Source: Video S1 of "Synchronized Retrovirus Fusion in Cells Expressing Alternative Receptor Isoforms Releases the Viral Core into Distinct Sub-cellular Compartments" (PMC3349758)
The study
The authors image single avian sarcoma and leukosis virus (ASLV) pseudoviruses in living CV-1 cells (African green monkey kidney) expressing one of two forms of the TVA receptor: transmembrane TVA950 or GPI-anchored TVA800. Viruses are taken up in 70 mM NH4Cl, which keeps endosomes neutral and blocks fusion. Washing it out is meant to trigger acid-dependent fusion at a known moment.

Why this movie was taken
It follows one internalized particle in a CV-1/TVA950 cell. Green is Gag-GFP, the viral content marker, whose brightness can change with pH or with loss of content; red is DiD, a pH-insensitive viral membrane dye; overlap looks yellow. Single merged view with a small overview inset at upper right. Upper-left text names the solution: NH4Cl, then plain HBSS for 2 min, then NH4Cl again. Methods give one two-colour image pair every 1.5 s at 37°C; playback is 5 frames/s. Scale bar 2 µm. No clock is visible in the two frames seen; the colour bar is unexplained.

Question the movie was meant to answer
How do the green and red signals of this particle behave as the solution is changed?

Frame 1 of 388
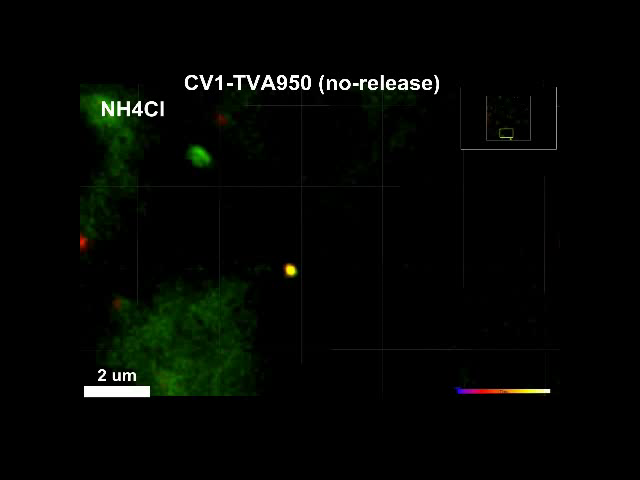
The system is a single ASLV pseudovirus that has been taken up by a CV-1 cell carrying transmembrane TVA950, and it probably sits in an endosome. Earlier work on ASLV shows two-step entry: TVA binding at neutral pH primes the viral Env, then endosomal acid drives it to merge the viral and endosomal membranes. The V-ATPase normally supplies that acid, but ammonia from NH4Cl enters the endosome and soaks up the protons, so primed Env should be held short of fusion.

The particle is in that arrested state now: with NH4Cl present, Gag-GFP and DiD both shine strongly from one compact spot, as expected for a virus with its content retained, its membrane labelled and its interior near neutral. One frame cannot prove that it is internalized. The diffuse haze is probably cellular autofluorescence, while nearby bodies showing only one signal lack the paired labels of an intact particle.

Washout should let the endosome acidify. GFP could then dim because protons reach the viral interior and quench it, or because it escapes through a fusion pore. Returning NH4Cl separates these: quenched GFP should recover, whereas lost GFP cannot. DiD tracks the particle throughout. The authors' "no-release" label states their interpretation, which this frame cannot yet test.

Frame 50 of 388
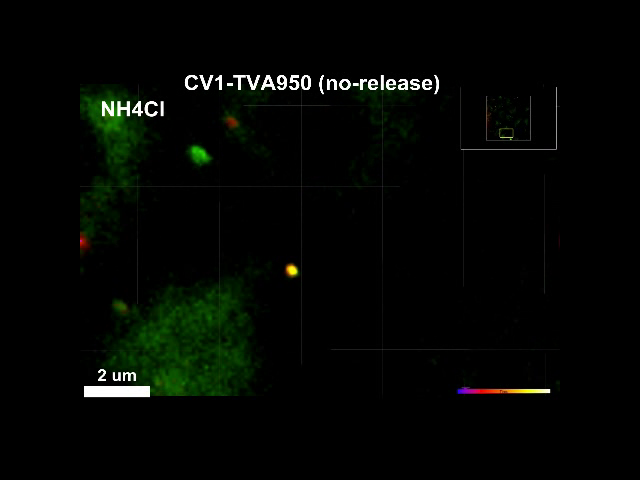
The endosome is still held near neutral, and the virus stays intact and unfused. Over these 49 frames, which hold only about 19 new images because each is repeated two or three times (roughly 30 s at one image pair per 1.5 s), Gag-GFP and DiD remain strong and together in one compact spot, with only small fluctuations. With NH4Cl buffering the lumen, primed Env probably lacks the acid it needs to complete fusion. The steady GFP also gives a baseline, so a sudden drop after washout would need a cause other than bleaching, although the spot is bright enough to saturate the display and a small loss could hide.

The particle moves only about 0.04 µm, so its carrier is not making long runs along microtubules. It may be tethered or confined in crowded cytoplasm, although a virus still bound at the surface could look equally still. A DiD-positive body elsewhere drifts by roughly 0.3 µm. The small body beside the hazy region shows weak signal in both channels at times, so my earlier "only one signal" was too strict for it.

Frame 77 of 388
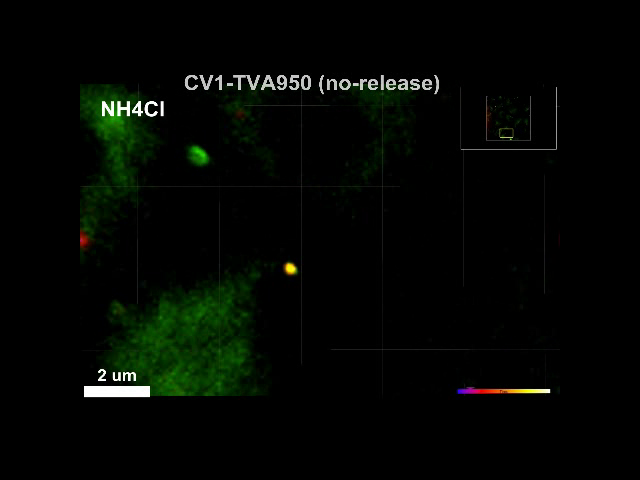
The endosome still appears to be held near neutral and the virus unfused. Gag-GFP and DiD stay strong and together over these 27 frames, about 11 new images or some 17 s at one image pair per 1.5 s, and the particle shifts by only about 0.06 µm. With no step down or steady decline in GFP, there is no sign of a fusion pore letting content out or of protons quenching it. This fits ammonia continuing to hold the lumen near neutral, though the movie does not measure lumen pH directly.

The small DiD-positive body that drifted earlier behaves differently. It stays visible for most of the interval, then dims sharply near the end and reappears only faintly, about 0.35 µm from its earlier position. It probably moved out of the focal plane: gradual bleaching would not be this abrupt, and the tracked virus keeps its DiD. Some structures therefore remain mobile in NH4Cl, so the virus's stillness probably reflects its local confinement or tethering rather than a general halt in movement.

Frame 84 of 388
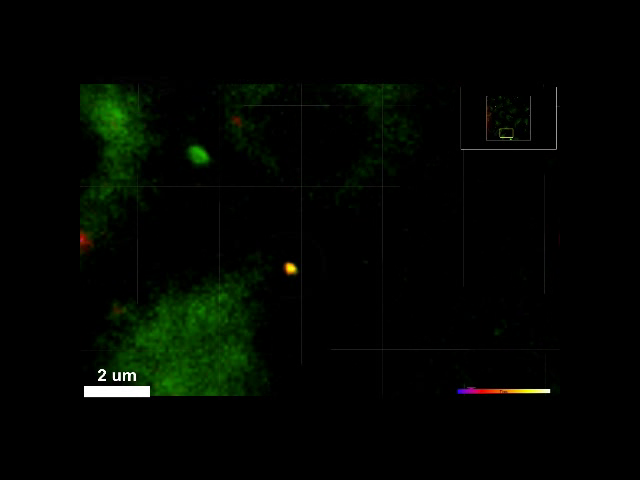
The viral interior is beginning to respond to washout. Between frames 77 and 82 Gag-GFP drops by about 15-20% relative to DiD, well outside the flicker seen in NH4Cl, and it stays down to frame 84, while DiD is nearly unchanged and the particle does not move. The NH4Cl label vanishes only at frame 84, so fresh solution probably reached the cell slightly before the label shows it. As NH3 leaves the cell, endosome and virus, the NH4+ left behind gives up protons, which would quench GFP. In other ASLV work, this first acidification after NH4Cl removal hardly depends on the V-ATPase (PMC3739801). The step is small and rests on two or three new images, so whether it lasts is still open. There is no deep GFP loss that would indicate content escaping through a pore.

The cellular haze brightens by about 15% over the same frames, the opposite direction to viral GFP. That argues against a general GFP-channel loss and suggests that the cell too is changing as the fluid is exchanged.

The mobile DiD-positive body brightens again, about 0.2 µm from its last position, supporting a return toward focus rather than bleaching.

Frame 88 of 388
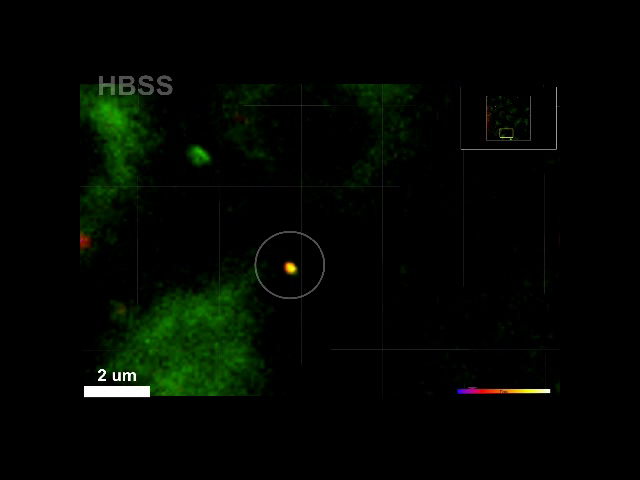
Ammonium is now being washed out, and the virus holds the small loss of Gag-GFP it has just undergone. The HBSS label fades in across these frames. GFP stays about 15-20% below its NH4Cl level relative to DiD, neither recovering nor falling further, so the drop at frames 80-82 was a real step rather than flicker. It fits an early fall in pH inside the virus: NH3 diffusing out leaves protons behind in the endosome and in the viral interior itself. Only two new images fall in this interval, so little real time has passed.

DiD and the remaining GFP stay together in one fixed, compact spot, with no sign of a pore releasing content. The cellular haze continues to brighten, so the two GFP-channel signals are moving in opposite directions and a dimmer excitation or a general defocus is unlikely to explain the virus.

The mobile DiD-positive body dims again while the virus does not lose DiD, consistent with its moving in and out of focus.

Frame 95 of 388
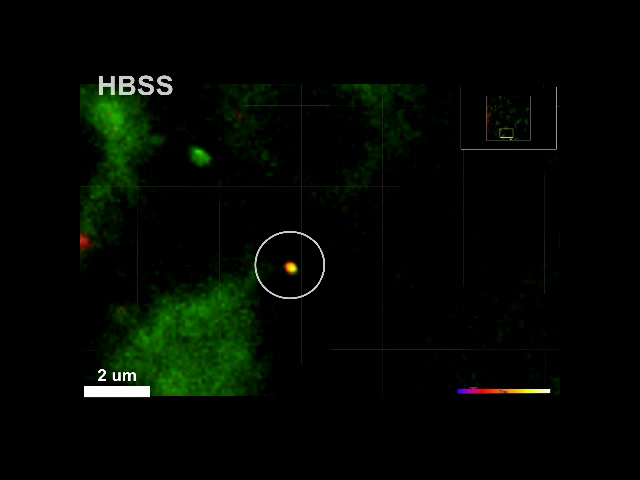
The viral interior is probably becoming slightly more acidic as the ammonium buffer leaves. As the HBSS label becomes almost fully visible, Gag-GFP stays below its NH4Cl level and slips a little further, to roughly 20-25% down relative to DiD, while DiD is steady and the particle moves by only about 0.02 µm. The loss has now lasted through several successive new images without a return to baseline. With no deep GFP loss, there is still no sign of a pore releasing content.

In other ASLV work, endosomal and intraviral pH both fall steadily once NH4Cl is removed (PMC3739801), because NH3 leaves both spaces and strands protons in each. The virus need not wait for protons to cross its envelope. Env, which faces the lumen, has probably begun to meet acid too, although GFP reports only the inside of the virus.

The cellular haze keeps brightening, while the neighbouring GFP-channel body has dimmed by some 15-20% from its early level, perhaps partly by bleaching, so part of the virus's small loss could have the same cause.

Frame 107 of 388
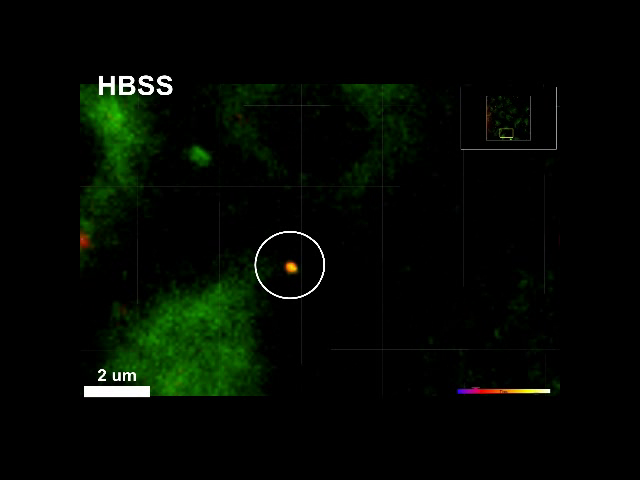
The virus is probably acidifying further. With the HBSS label fully on from about frame 97, Gag-GFP drifts down from about 20% to about 30% below its NH4Cl level relative to DiD, and by frame 107 the particle is more clearly dominated by its DiD. DiD itself stays compact and the particle hardly moves, so the virus has not simply left focus.

A modest, progressive GFP loss with DiD retained fits partial quenching as NH3 leaves and protons stay behind in the core. A pore large enough to release free GFP would be expected to cause a deeper loss, which is not seen here.

The nearby GFP-channel body without evident DiD also dims and blurs at frame 107, and has been losing signal since washout began. It could be acidifying too, but bleaching or a slight focus change could produce the same dimming and might contribute to the virus's loss. The cellular haze does the reverse: it has brightened to about 1.5 times its starting level and is levelling off, so the GFP channel as a whole is not fading.

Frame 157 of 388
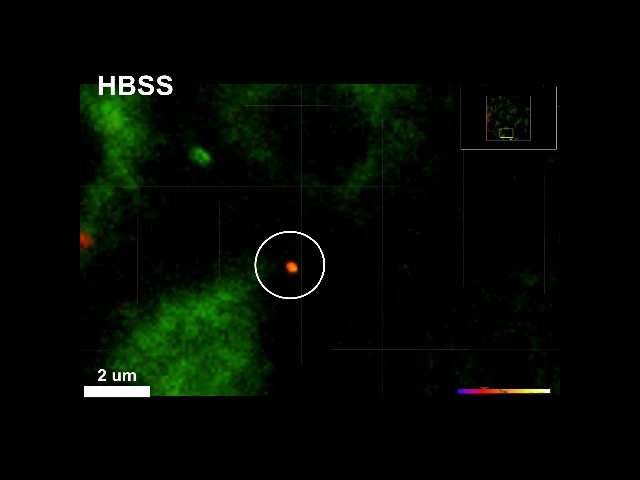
The viral interior keeps acidifying. Gag-GFP partly rebounds relative to DiD around frames 114-124, but only to about three quarters of its NH4Cl level, so the virus never regains its starting state. From about frame 125 it falls faster, flickers near frames 134-139, then reaches a new low by frame 157, at a little over 40% of the NH4Cl level. DiD stays compact and nearly constant and the particle barely moves, so its membrane remains in place.

A gradual, partial loss fits protons accumulating in the core after NH3 has left and quenching GFP, with V-ATPase pumping probably adding to the drop later. Simple bleaching is unlikely to account for it, given the NH4Cl baseline and the nearby GFP-channel body, which dims by only about a tenth over the interval. The cellular haze holds the raised level it reached after washout, which argues against a general signal loss.

No abrupt content loss is visible, but slow leakage through a small pore could look similar. In other ASLV work, particles that fail to fuse dim continuously in HBSS and recover only in NH4Cl (PMC3739801), so restoring NH4Cl will test whether the missing GFP is recoverable.

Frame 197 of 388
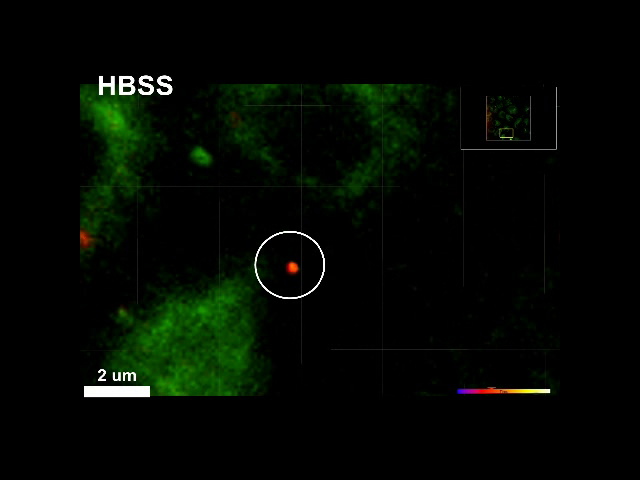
The viral interior is probably still acidifying, and nothing suggests that it has opened to the cytosol. Gag-GFP rises slightly around frames 159-164, then falls again and is weakest relative to DiD in frames 189-197, at roughly 30% of its NH4Cl level. DiD stays compact and loses only a few percent, and the particle barely moves. The neighbouring GFP-channel body dims by about 15% and the haze by about 5%, far less than the virus, so neither defocus, bleaching nor a general GFP loss explains the shift.

This slow, deep but partial decline fits acid accumulating in the core. GFP has a pKa near 6, so a mildly acidic interior dims it without extinguishing it. In other ASLV work, a fusion pore re-neutralizes the core and restores the fluorescence of a retained pH sensor before NH4Cl returns (PMC3739801); no sustained rebound appears here. Acid may already have triggered Env. Hemifusion would not change GFP; it can brighten DiD in cells with much TVA950 (PMC3024281). No brightening is seen, but the DiD spot is saturated on this display, so that is a weak test. Slow leakage also remains possible, so restoring NH4Cl is still the decisive test.

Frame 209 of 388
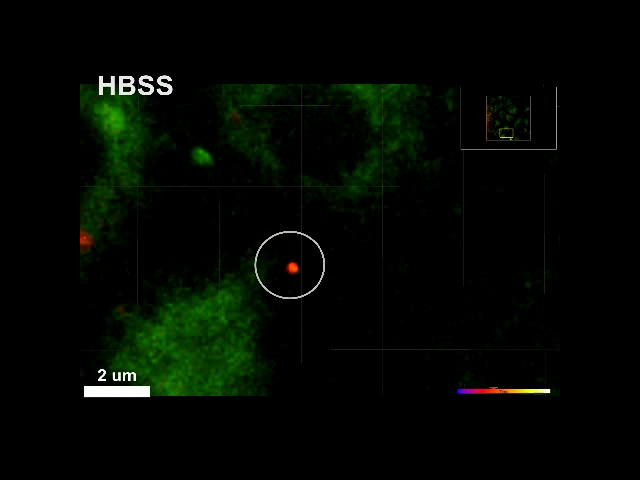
The virus now looks settled in its acid-exposed, still unresolved state. Gag-GFP stays at the reduced level relative to DiD, about 30% of its NH4Cl level, perhaps slightly lower still by frame 209, but the difference is within flicker. It neither collapses further, as release of the remaining content would make it do, nor rebounds, as a pore to less acidic cytosol could. A flattening loss is what quenching should produce once proton gain and leak balance and the viral interior approaches the pH of the lumen, whereas continuous leakage would be expected to keep draining signal. The interval is too short to exclude a slow leak.

DiD remains compact and the particle stays put. Compactness does not exclude lipid mixing, because in earlier ASLV work DiD that spread into an endosomal membrane still looked punctate (PMC3024281). The small dual-signal body beside the haze loses GFP relative to DiD at frame 209, but it is too faint to serve as a second pH reporter.

The HBSS label begins to fade at frame 209, so NH4Cl is probably about to return and test recoverability.

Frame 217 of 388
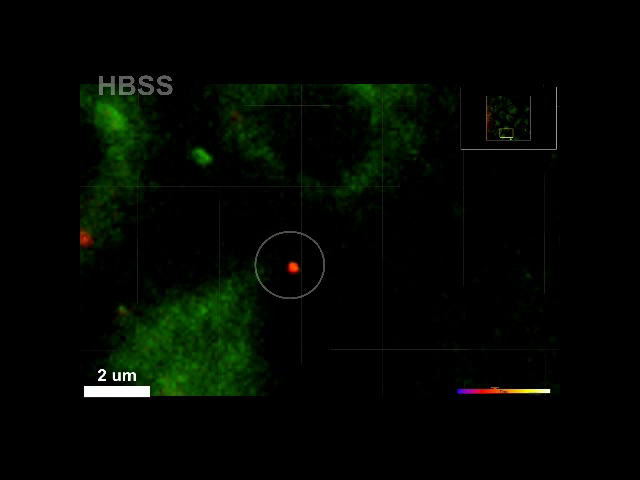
The virus stays in its acid-exposed state, with no visible change in the interval. Gag-GFP remains low relative to DiD, rising very slightly around frames 214–216 and slipping back by frame 217, which is within flicker. This slightly extends the plateau and so favours quenching at a steady internal pH over continuing leakage, although a few frames, some of them apparent repeats, cannot exclude a slow leak. DiD stays compact and the particle stays put.

The HBSS label is still fading without NH4Cl being named, and the absence of a GFP rebound gives no sign that ammonia has reached the endosome. Once it does, NH3 should bind lumenal protons within seconds, so this low, steady GFP is the baseline against which to judge recovery.

The small dual-signal body beside the hazy region regains GFP by frames 214–217, so its loss at frame 209 was flicker or focus, not a pH response.

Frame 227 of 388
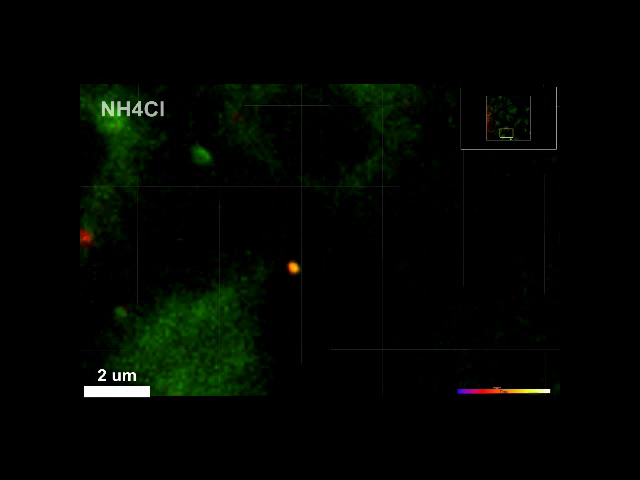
The viral interior appears to be returning toward neutral pH, so at least part of the missing GFP signal had been quenched rather than lost. Gag-GFP stays low relative to DiD through frame 226, while the NH4Cl label is fading in, then more than doubles at frame 227, from under 30% to about 65% of its first NH4Cl level. The rise falls between two successive new images, or about 2 s. DiD stays compact and in place. The neighbouring GFP-channel body does not brighten and the cellular haze fades, so neither refocusing nor a general gain in GFP explains the jump.

NH3 crosses both the endosomal and viral membranes and binds protons in the core directly. The slower decline is harder to explain by membrane crossing alone, since NH3 leaving should also strand protons quickly; gradual fluid exchange, buffering and later proton pumping probably all slowed it.

Escaped GFP could not return, so my slow-leak alternative weakens. A small pore to less acidic cytosol could also restore GFP, but the timing favours ammonia, as in unfused ASLV particles elsewhere, which recover only in NH4Cl (PMC3739801). One bright image must still prove lasting, and it does not yet show full recovery.

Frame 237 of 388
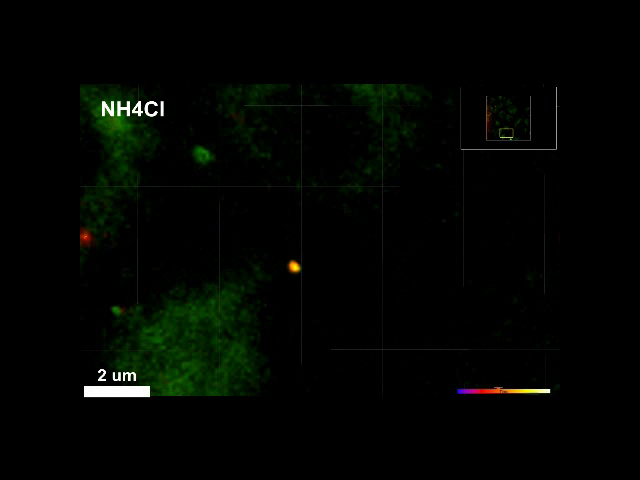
The viral interior is staying re-neutralized, so the recovery that rested on one bright image now looks real. Gag-GFP remains raised relative to DiD from frame 227 to 237, gaining a little more by frames 232-235 to reach about three quarters of its first NH4Cl level, while the NH4Cl label becomes fully visible. The neighbouring GFP-channel body is steady and the cellular haze is dimmer, so a general gain in GFP is not the cause. Lasting recovery means that much of the Gag-GFP stayed inside and was only quenched; loss of most content through leakage is now unlikely. A small pore to the cytosol is still not formally excluded, and hemifusion would go unseen by GFP. DiD stays compact and the particle shifts by only about 0.04 µm.

In the small dual-signal body beside the haze, GFP and DiD appear side by side from frame 234, about 0.2 µm apart. It may be two adjacent structures, or one moving between exposures if the channels are taken in sequence; it is not evidence of content separating from a viral membrane.

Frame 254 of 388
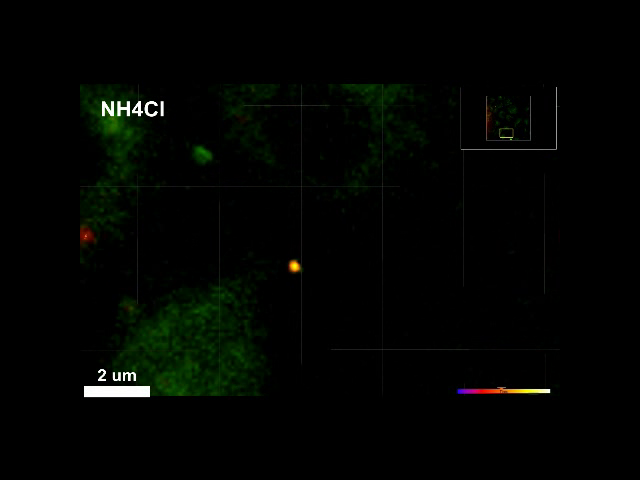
The viral interior remains re-neutralized, and the virus still holds its Gag-GFP. With NH4Cl present throughout, GFP stays raised relative to DiD, varying only within flicker, and the particle barely moves. This plateau strengthens the case that the earlier dimming was mostly reversible quenching. It also suggests that ammonia now balances proton pumping. Env may have met acid during the HBSS period, but nothing shows that it opened a pore large enough to release content; hemifusion or a small pore that keeps Gag-GFP inside remains possible.

The small dual-signal body beside the haze changes more. Its GFP and DiD spots lie about twice as far apart by frame 240, then the GFP spot fades by frame 243, leaving weak, mixed signal near the DiD position. The widening gap favours two neighbouring structures, one probably drifting out of focus. Acid quenching is unlikely in NH4Cl, but with signal this faint, loss of GFP from that body cannot be excluded.

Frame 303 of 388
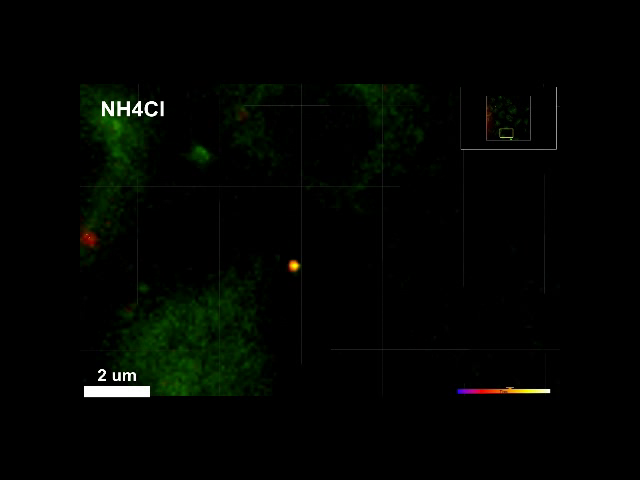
The viral interior remains near neutral and the virus still holds its Gag-GFP. With NH4Cl present throughout, GFP dips relative to DiD at frame 270, is back by frame 279, and flickers again without a trend through frame 303. That differs from the sustained dimming in HBSS, so ammonia is probably still offsetting proton pumping. The long plateau also argues against slow leakage begun during the acid period: a draining core should keep losing signal even at neutral pH. If acid did trigger some Env, no content-releasing pore has followed, though hemifusion or a pore too small to pass Gag-GFP would still go unseen. The particle moves only about 0.02 µm, so it stays confined.

Beside the haze, a GFP spot is visible again at frames 262–287, weakening my suggestion that this body had lost its GFP. The spot is absent at frame 295; at frame 303 a GFP spot lies on the opposite side of the DiD spot, about 0.75 µm away. If it is the same one, the two are separately moving structures.

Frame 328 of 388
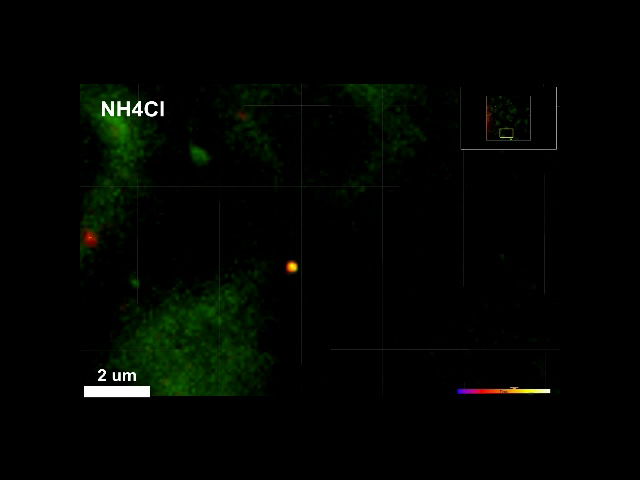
The virus remains intact at near-neutral pH, with no new response. Over this interval Gag-GFP and DiD stay strong and together in one compact spot, and GFP shows no trend beyond flicker. Ammonia is probably still balancing the V-ATPase, and the longer plateau further weakens slow content leakage. It cannot reveal hemifusion or a pore too small to pass Gag-GFP. The particle shifts by only about 0.07 µm, mostly late in the interval, more like local jostling of a confined carrier than motor-driven transport.

Beside the haze, the GFP and DiD spots now look more clearly like separate structures. Between frames 315 and 320 the GFP spot moves roughly 0.4 µm while the DiD spot hardly moves, and at frames 318-320 the DiD spot shows GFP-channel signal of its own, so it has not simply lost its content to the other spot. The DiD spot then fades by frame 324 and is only faint at frame 328. One rigid particle imaged in two successive exposures would not keep such a wide, changing gap, so that earlier option is now unlikely. Their identities remain unknown, and they are not evidence of viral content release.

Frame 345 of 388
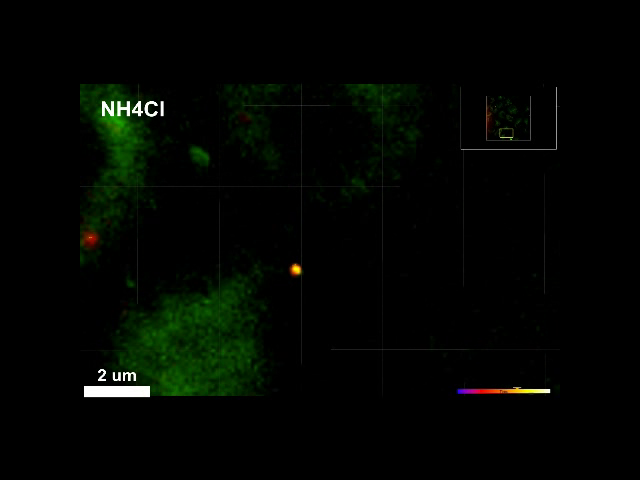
The virus is still intact at near-neutral pH, but its carrier has begun to creep. Over these 17 frames the particle moves about 0.15 µm, mostly in one direction and in small steps, extending the slight shift seen late in the previous interval. The neighbouring GFP-channel body and the large DiD-positive body stay nearly fixed, while the small GFP spot beside the haze shifts a similar distance the opposite way, so stage drift is unlikely. A loosened tether or slow flow of the surrounding cytoplasm could produce this; it is far too short and slow to look like a sustained microtubule run. My picture of pure local jostling may therefore need softening, although confined diffusion could still give such a drift.

Gag-GFP and DiD travel together as one compact spot, and GFP varies relative to DiD only within flicker. Content and membrane thus remain coupled while the carrier moves, with no new sign of acidification or content release.

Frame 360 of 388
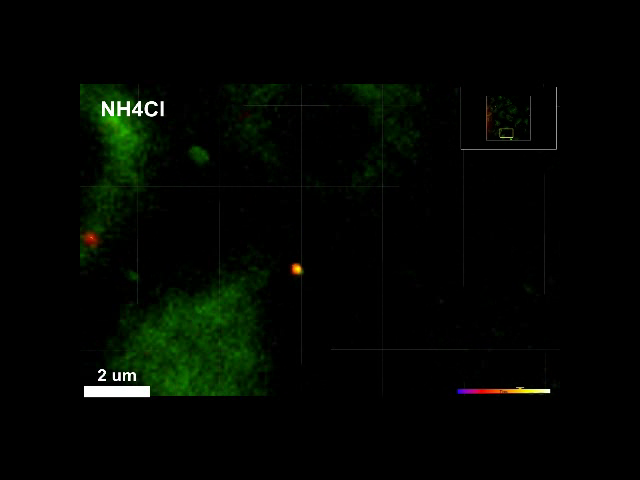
The virus remains intact, and its carrier has nearly stopped creeping. The particle shifts only about 0.03 µm over these 15 frames, compared with roughly 0.15 µm in the previous 17, so the drift I noted at frame 345 looks more like a brief excursion within a confined space than the start of transport.

Gag-GFP looks somewhat weaker relative to DiD from about frame 355, by roughly a tenth, and by frame 360 a faint GFP fringe shows at one edge of the particle. With NH4Cl still present, re-acidification is unlikely, and the dip resembles the one that reversed after frame 270. The offset between the two signals is about 0.03 µm, far below optical resolution, so slight motion between channel exposures could explain it; it is not evidence of content leaving the envelope. A small late loss cannot be excluded unless GFP recovers.

Beside the haze, the GFP spot moves about 0.2 µm while its faint DiD neighbour stays nearly fixed until it disappears by frame 360, again fitting separate structures.

